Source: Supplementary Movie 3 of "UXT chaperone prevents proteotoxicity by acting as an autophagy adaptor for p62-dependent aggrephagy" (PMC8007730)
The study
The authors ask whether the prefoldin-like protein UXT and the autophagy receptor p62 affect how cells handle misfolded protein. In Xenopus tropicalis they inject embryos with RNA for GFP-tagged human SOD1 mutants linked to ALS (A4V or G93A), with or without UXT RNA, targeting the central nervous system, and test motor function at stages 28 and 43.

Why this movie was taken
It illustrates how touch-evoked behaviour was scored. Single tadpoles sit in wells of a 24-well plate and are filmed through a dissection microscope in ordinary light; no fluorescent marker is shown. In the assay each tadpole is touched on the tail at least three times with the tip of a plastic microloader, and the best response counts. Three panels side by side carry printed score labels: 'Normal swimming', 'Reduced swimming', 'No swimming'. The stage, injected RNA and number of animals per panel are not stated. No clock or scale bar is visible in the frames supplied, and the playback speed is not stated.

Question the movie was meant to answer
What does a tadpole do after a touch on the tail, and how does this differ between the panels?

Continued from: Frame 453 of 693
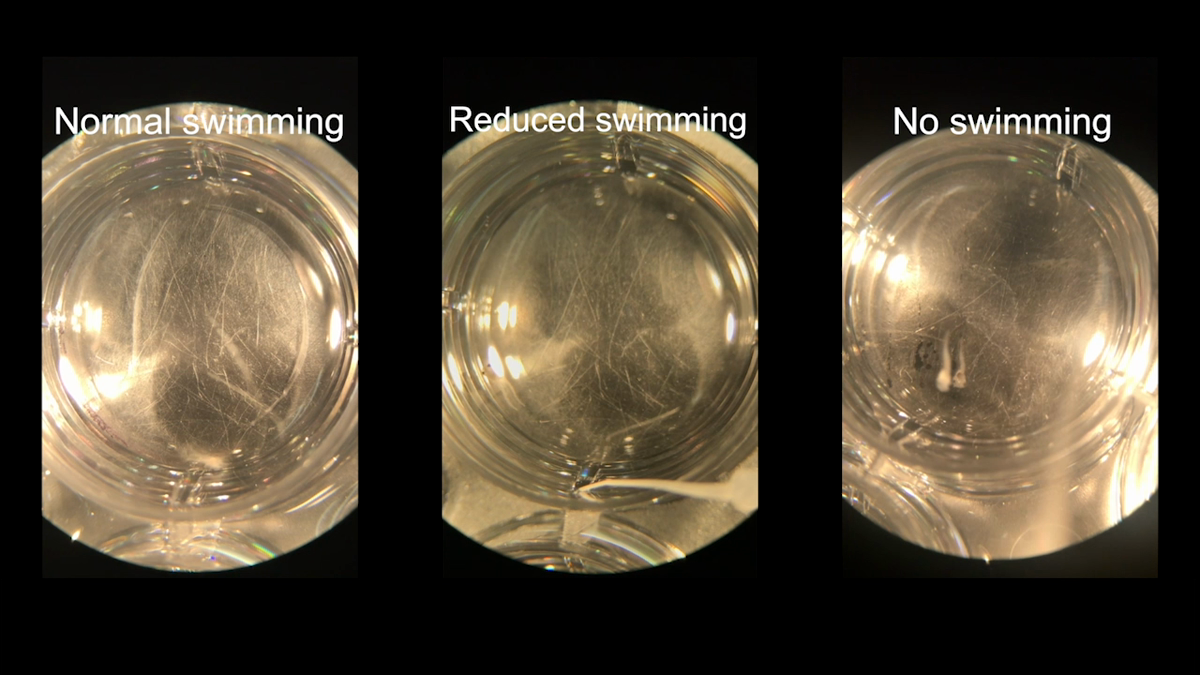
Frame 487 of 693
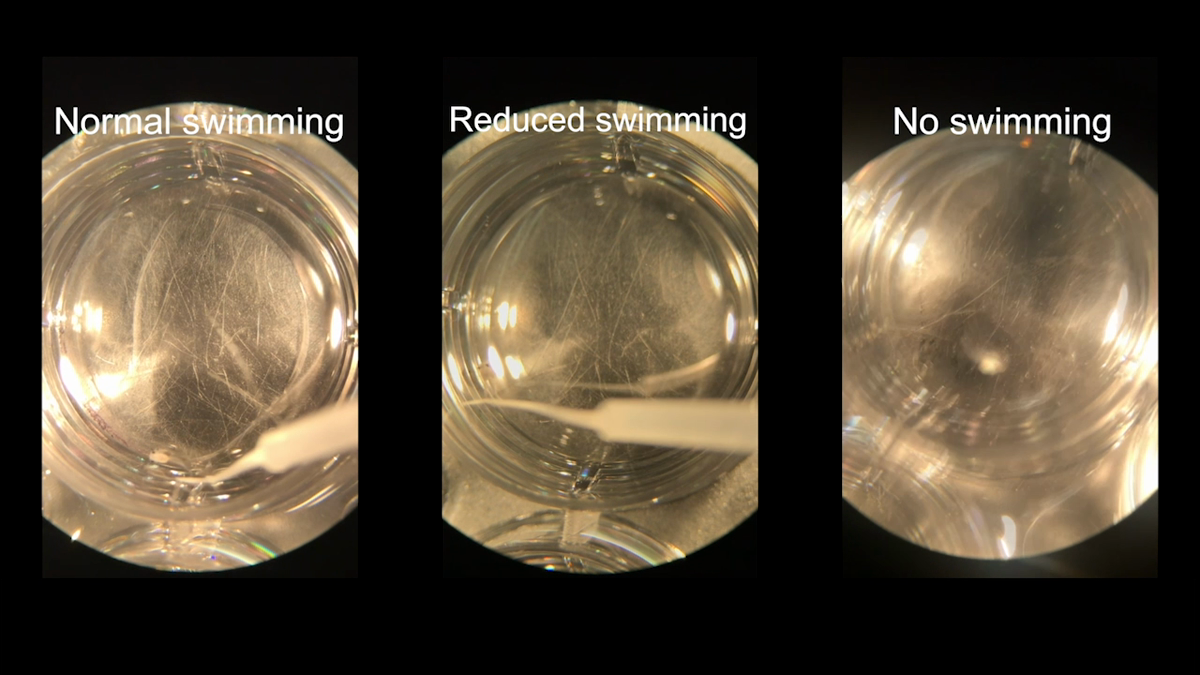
The "No swimming" tadpole turns slowly without swimming. With the probe gone, its head swings round through roughly 35 degrees, covering about an eighth of the well's width, while the tail tip hardly shifts and no tail beat or burst is visible. Scratches beside it stay put for most of this, so the turn is its own or the water's. Leftover water flow could swing it this way, as could its skin cilia, which need no spinal rhythm, so slow movement alone is not evidence of a working swimming circuit. Blur in the last frame hides its posture.

The "Reduced swimming" tadpole remains against the side wall, its dark eyes showing beside the reflections, and the probe now arrives just below it. No response can be scored yet. The slender pale streak on the far side follows the sweeping probe and is probably its reflection.

The "Normal swimming" panel repeats its earlier circuit of the well and the join that follows it (about 194–228), so the travel with no probe in view is not a second example.

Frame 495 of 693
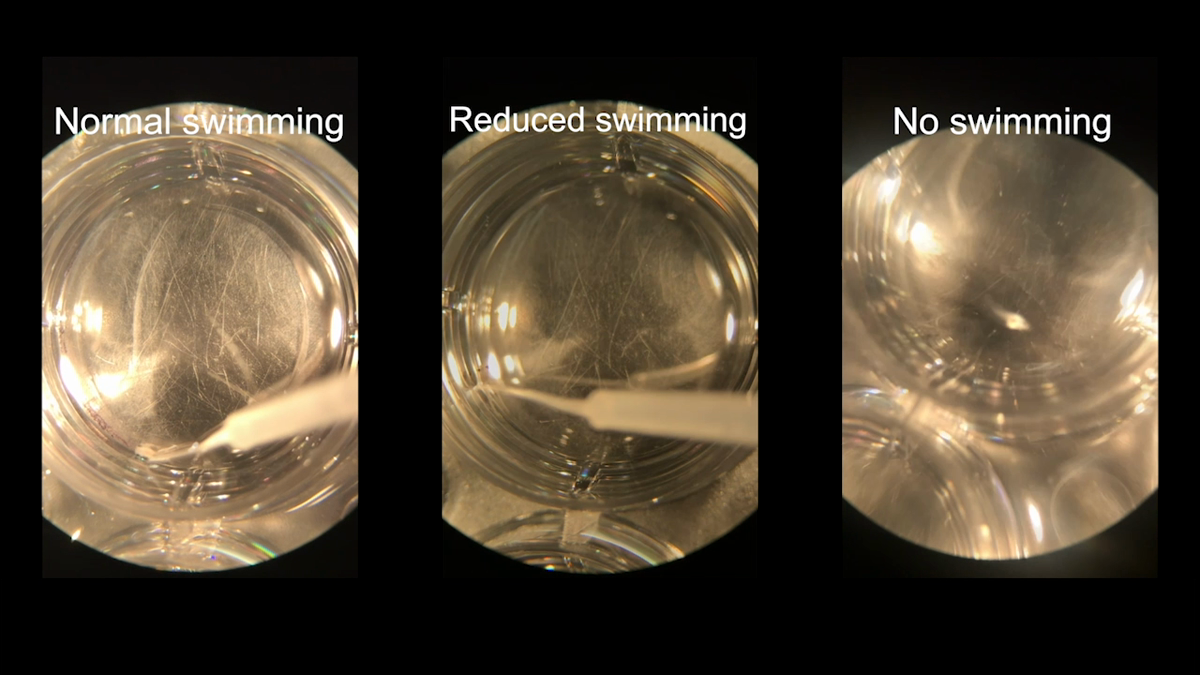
The "No swimming" tadpole shows no propulsive output while the probe is out of view. Its apparent shift is mostly the plate and view moving, because scratches on the well floor move with it, and relative to these it goes almost nowhere. Now sharper, the animal holds its head in one direction with its slender tail trailing behind. The tail tip is hooked at first and looks straighter by the end. Relaxing tail muscle, a weak one-sided contraction ending, or a slight roll could each explain that. A single change in bend gives no sign of left-right alternation, and with no touch here it says nothing about sensation.

The "Reduced swimming" tadpole stays at the wall as the probe tip slides up to its body; its eyes remain visible in the glare, and no swim follows within these few frames. The "Normal swimming" panel repeats the approach to the resting tadpole at the lower wall, with nothing new to score.

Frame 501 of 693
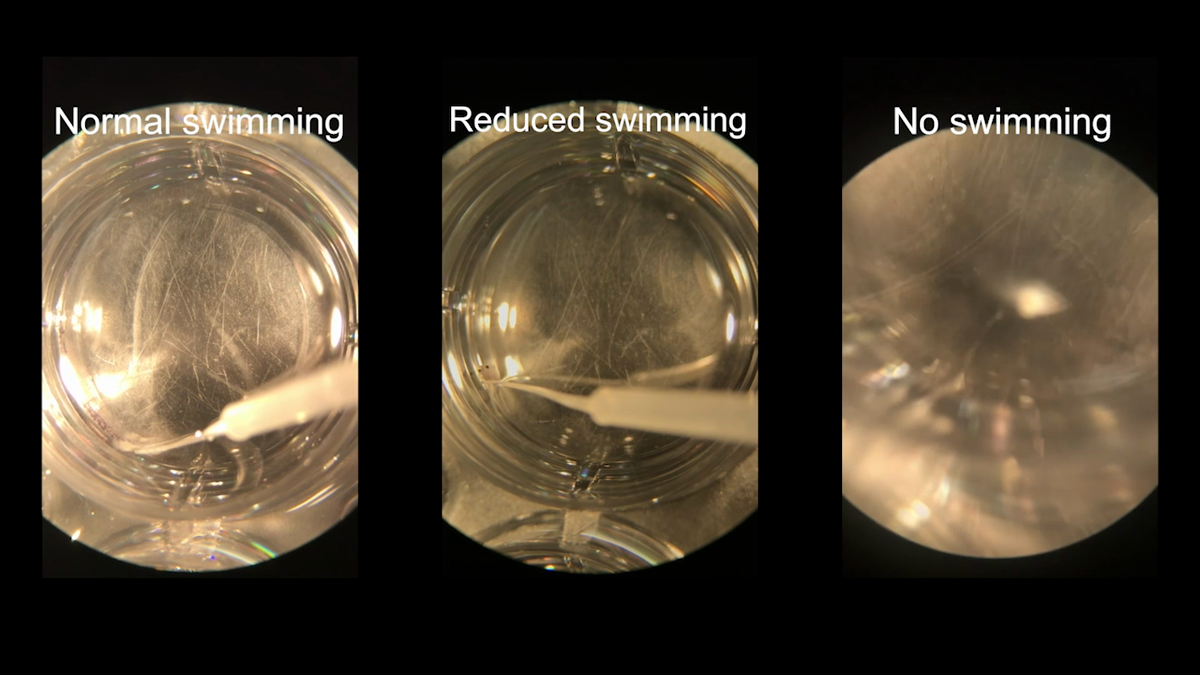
The "No swimming" tadpole still produces no visible motor output. It looks larger only because the magnification rises. It keeps the same place relative to the marks on the well floor, and its head points the same way with the tail trailing behind. No probe is in view, so this quiet interval shows only that it does not swim spontaneously; it is not a failed touch response. Defocus could hide a faint tail twitch.

The "Reduced swimming" tadpole now meets the probe at the wall. Its pigmented eye and head stand out as the tip crosses its body, partly because the bright reflections there shift. It may have been nudged or have turned its head slightly, but no escape follows, so the touch has not yet evoked sustained swimming.

The "Normal swimming" panel repeats the tail touch at the lower wall, seen before, so it adds no new trial.

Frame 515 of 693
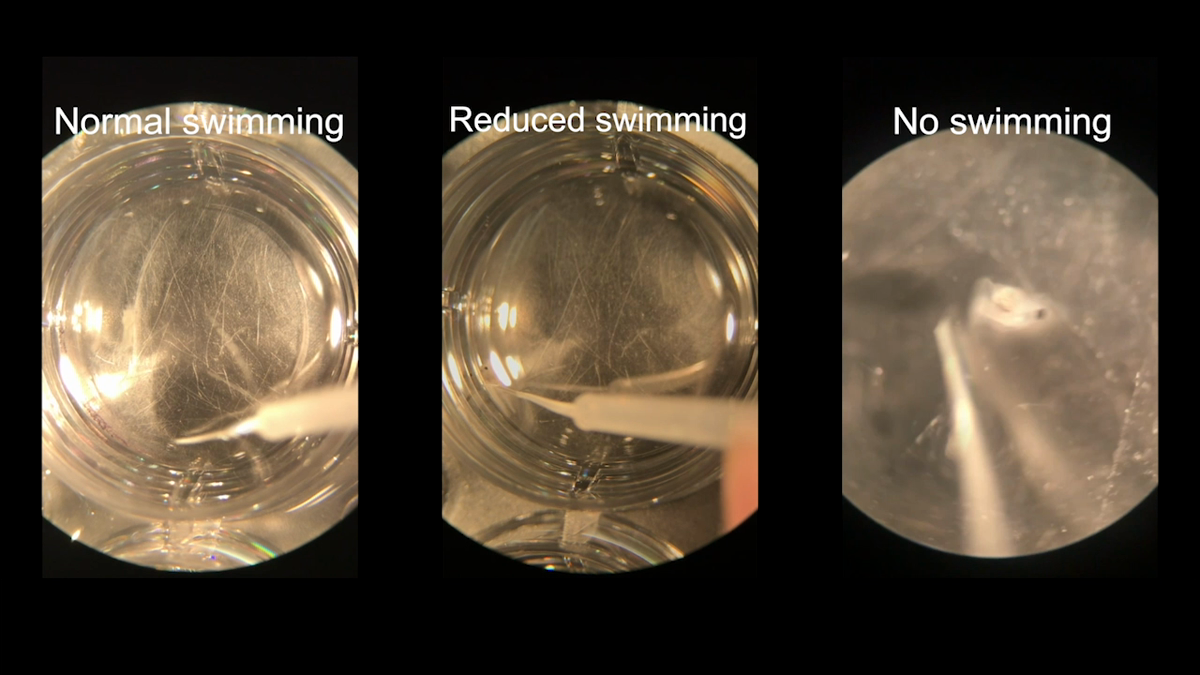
The "No swimming" tadpole still produces no visible escape, but it is now in a position to be tested. While the magnification rises and the probe is absent, it keeps its heading and stays put relative to the floor marks, so its motor system remains quiet at rest. View, focus and probe position then change at once, probably a cut, so its new posture is not evidence of a movement. The closer view shows an opaque head and trunk with a dark spot at the leading end, probably the eye; the tail is not yet resolved. The tip lies beside the rear of the trunk, but contact is not certain, so no failed reflex can be scored yet.

The "Reduced swimming" tadpole's eye stays by the wall as the tip eases back, so no swim has followed.

The "Normal swimming" panel repeats the departure from the lower wall already described, with the tadpole travelling up the side of the well while the probe stays behind.

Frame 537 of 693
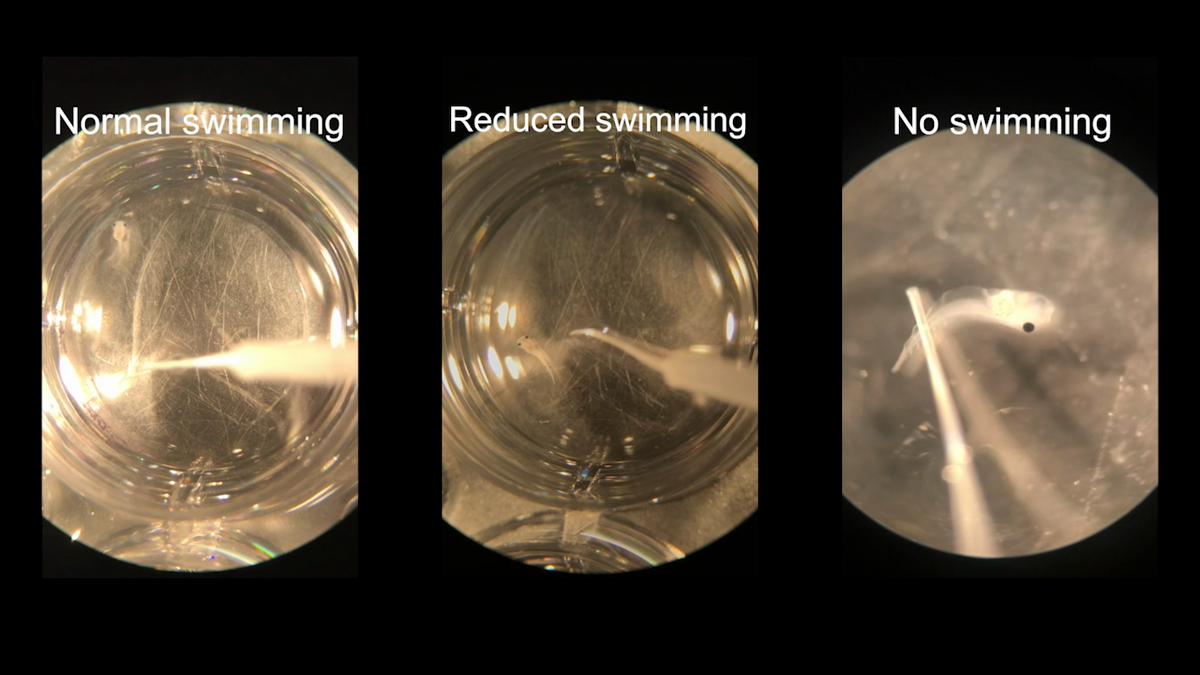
The "No swimming" tadpole now fails a fairly clear test. Its eye and translucent tail come into view, then the probe lies across the tail with the tip showing beyond it. The tail keeps its broad curve without an alternating bend or burst; the body tilts and later shifts sideways with the probe, so it is being dragged. Sensation, spinal drive or muscle could each be the failing step, and a brief twitch could be missed.

The "Reduced swimming" tadpole emerges from the glare with its head still toward the wall and its tail curved inward. It probably was drawn out tail-first by the withdrawing probe, though a weak bend may have helped.

The "Normal swimming" panel begins its opening sequence for the third time, the slow headfirst travel that ends a touch-evoked bout. It is no further response.

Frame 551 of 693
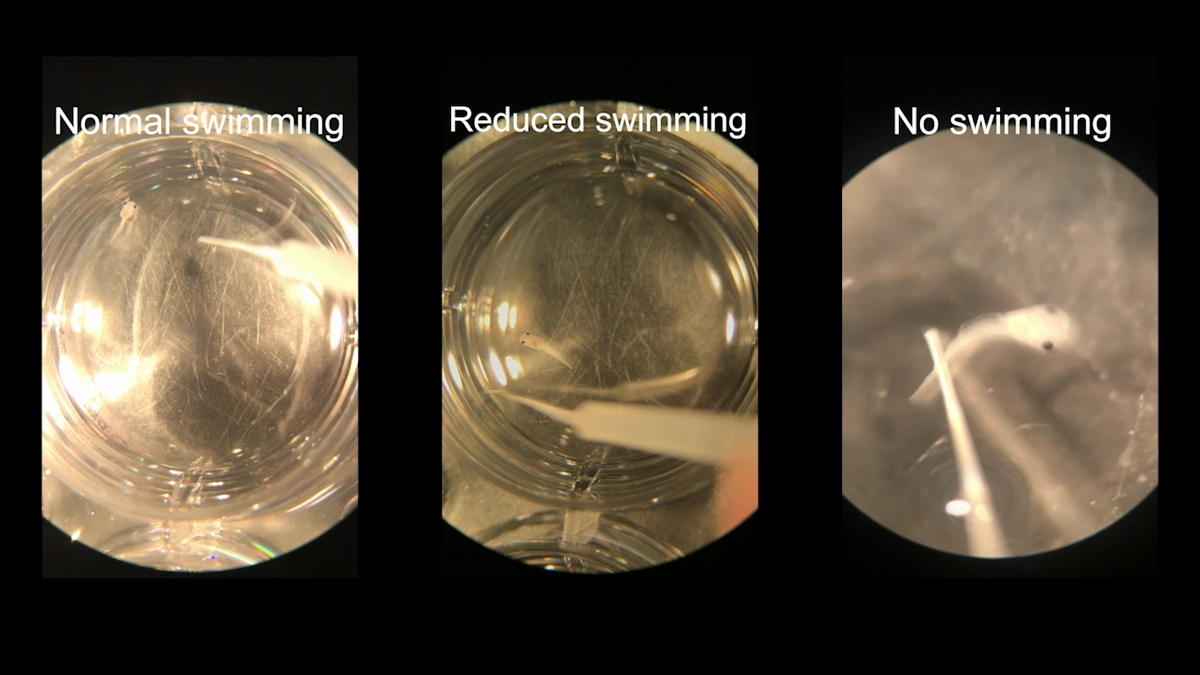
The "Reduced swimming" tadpole unbends its tail without travelling. Its head, with both pigmented eyes now visible, stays by the wall while the curved tail straightens over a few frames with the probe clear of it. One-sided muscle contraction probably relaxed and the notochord's stiffness restored the axis, although recoil from an earlier tug would look similar. The returning tip then passes close to the tail's end and the animal stays put. Contact is uncertain, so this is not yet a failed reflex.

The "No swimming" tadpole keeps the same broad tail curve while the probe remains across or beside it, with no alternating bend. Its late displacement probably comes from the plate or view, since probe and floor marks shift too. Sustained contact is thus evoking no visible rhythm, but brief twitches could be lost in the blur.

The "Normal swimming" panel, repeating its opening, shows the bout nearly over, with the tadpole edging only slightly forward along the wall.

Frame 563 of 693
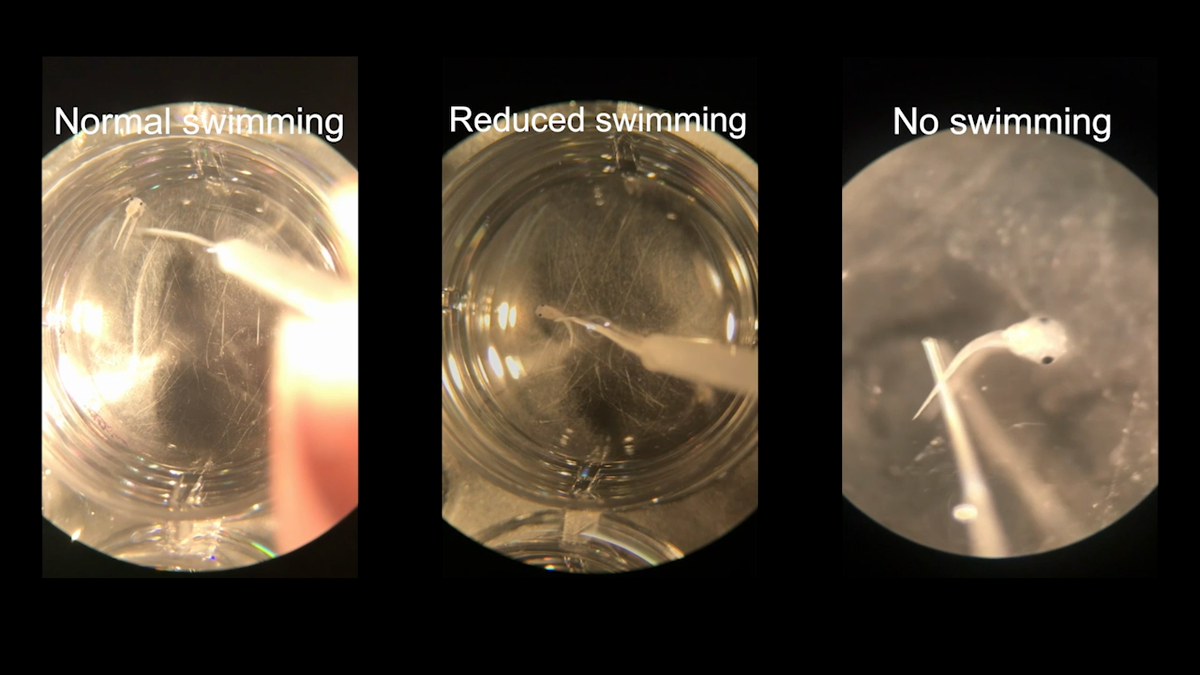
The "Reduced swimming" tadpole meets the probe with a bend rather than a swim. As the tip sweeps along its body toward the head, the nearly straight tail ends up hooked to one side. This fits one-sided muscle contraction after touch, so sensation may still reach the spinal cord, but the shaft overlies the tail and could be folding it. The head shifts only about an eighth of the well's width, in step with the tip, so that travel is probably pushing. No alternating bends can be seen.

The "No swimming" tadpole keeps its broad tail curve across the probe, but rolls slightly: its second eye comes into view and the tail looks narrower, as when its fins are seen edge-on. Sharper focus contributes. The roll is slow and could be passive, so prolonged contact still evokes no visible rhythm.

The "Normal swimming" panel repeats the probe's approach to the resting tadpole at the upper wall, with no new response.

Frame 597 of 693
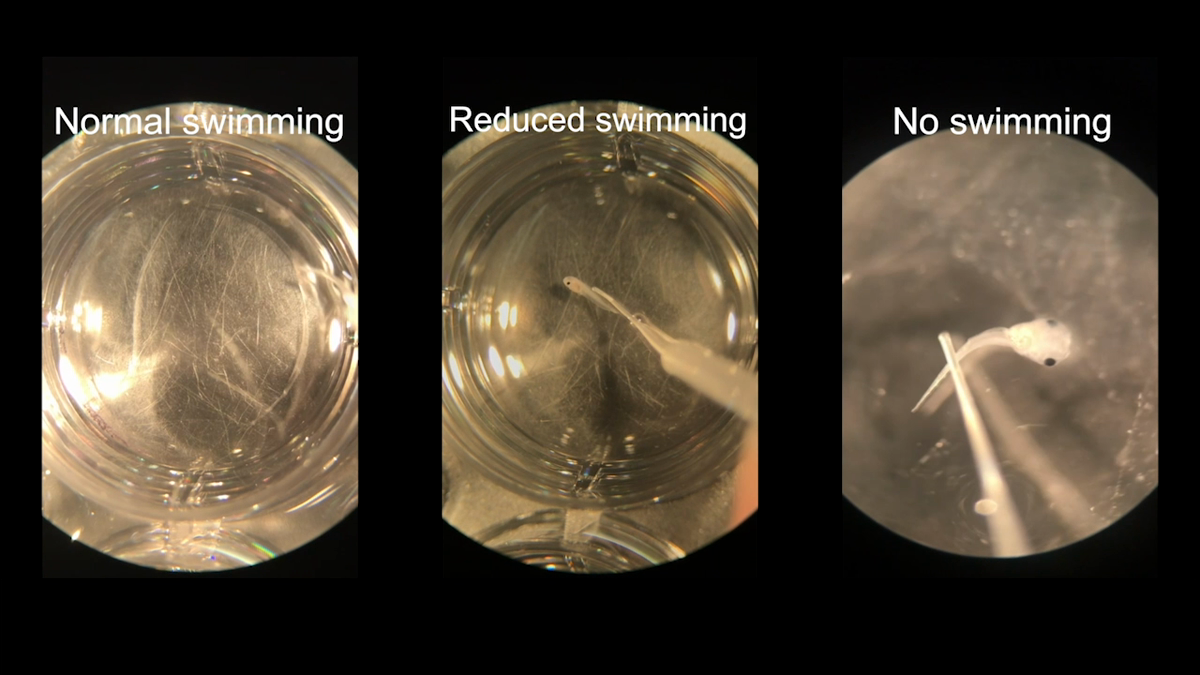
The "Reduced swimming" tadpole shifts about a seventh of the well's width as the tip withdraws, then stops. A push or a brief propulsive bend could explain this hop. Its tail hook opens and stays nearly straight with the probe clear, so the bend was reversible: muscle relaxing and notochord recoil would both do this. When the probe returns along the tail, the animal holds its place, so no renewed swim has followed yet.

The "No swimming" tadpole keeps its broad tail curve across the probe. Prolonged contact still evokes no visible rhythm, possibly because a constant touch is a weaker trigger than a fresh one.

The "Normal swimming" panel shows the tail touch and departure of 47–63 for the third time. The contrast with the other two is real, but repetition of one recording does not make the escape more reproducible.

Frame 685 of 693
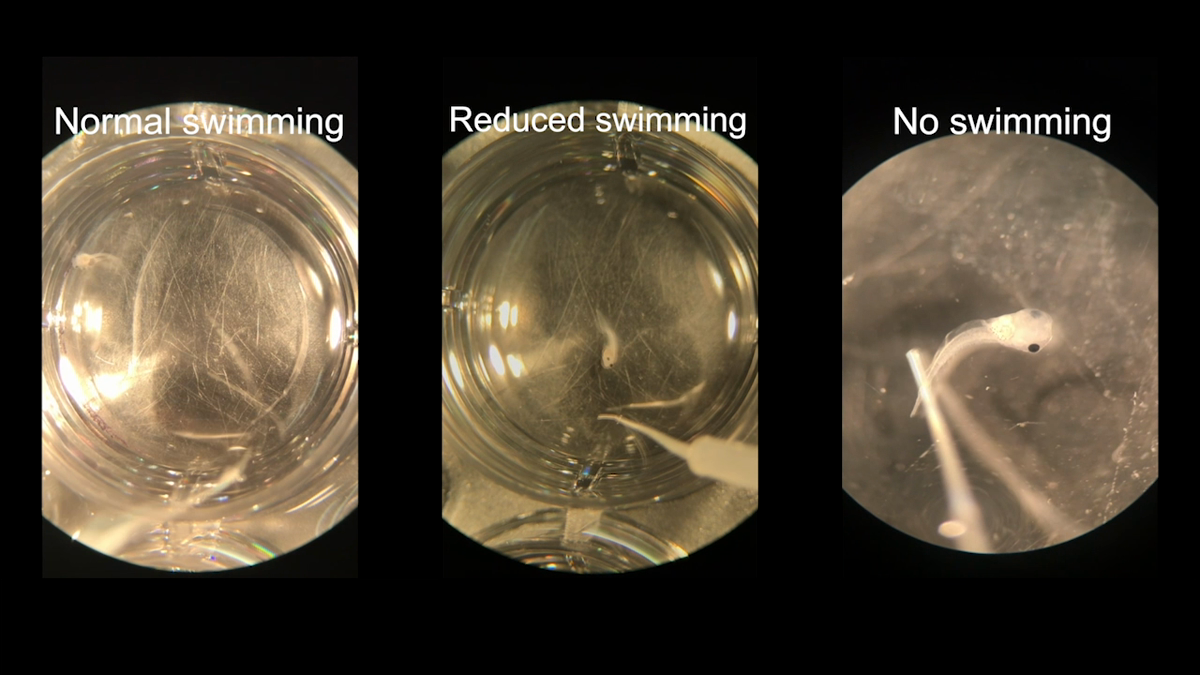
The "Reduced swimming" tadpole first hooks its tail and shifts slightly with the probe well clear, so its muscle drive is still self-generated. After the probe crosses its tail, it passes through an S-shaped bend, turns and extends but stays close by. The S hints that bends of opposite sign can coexist along the body, though the probe overlies it just before. The tip then meets its head, and it ends about a quarter of the well away, headfirst and slightly bent. Because the probe moved the same way, short swimming and entrainment both fit, although it had already begun to turn before that contact.

The "No swimming" tadpole keeps its broad tail curve as the probe slides toward the tail's end. Its far eye fades and the tail fin shows again, probably as the earlier slow roll reverses passively. No alternating bends are visible, and the failing step remains unidentified.

The "Normal swimming" panel once more repeats the slow glide to the lower right wall and the strong bend and crossing that follow the probe's arrival at the animal's head end.

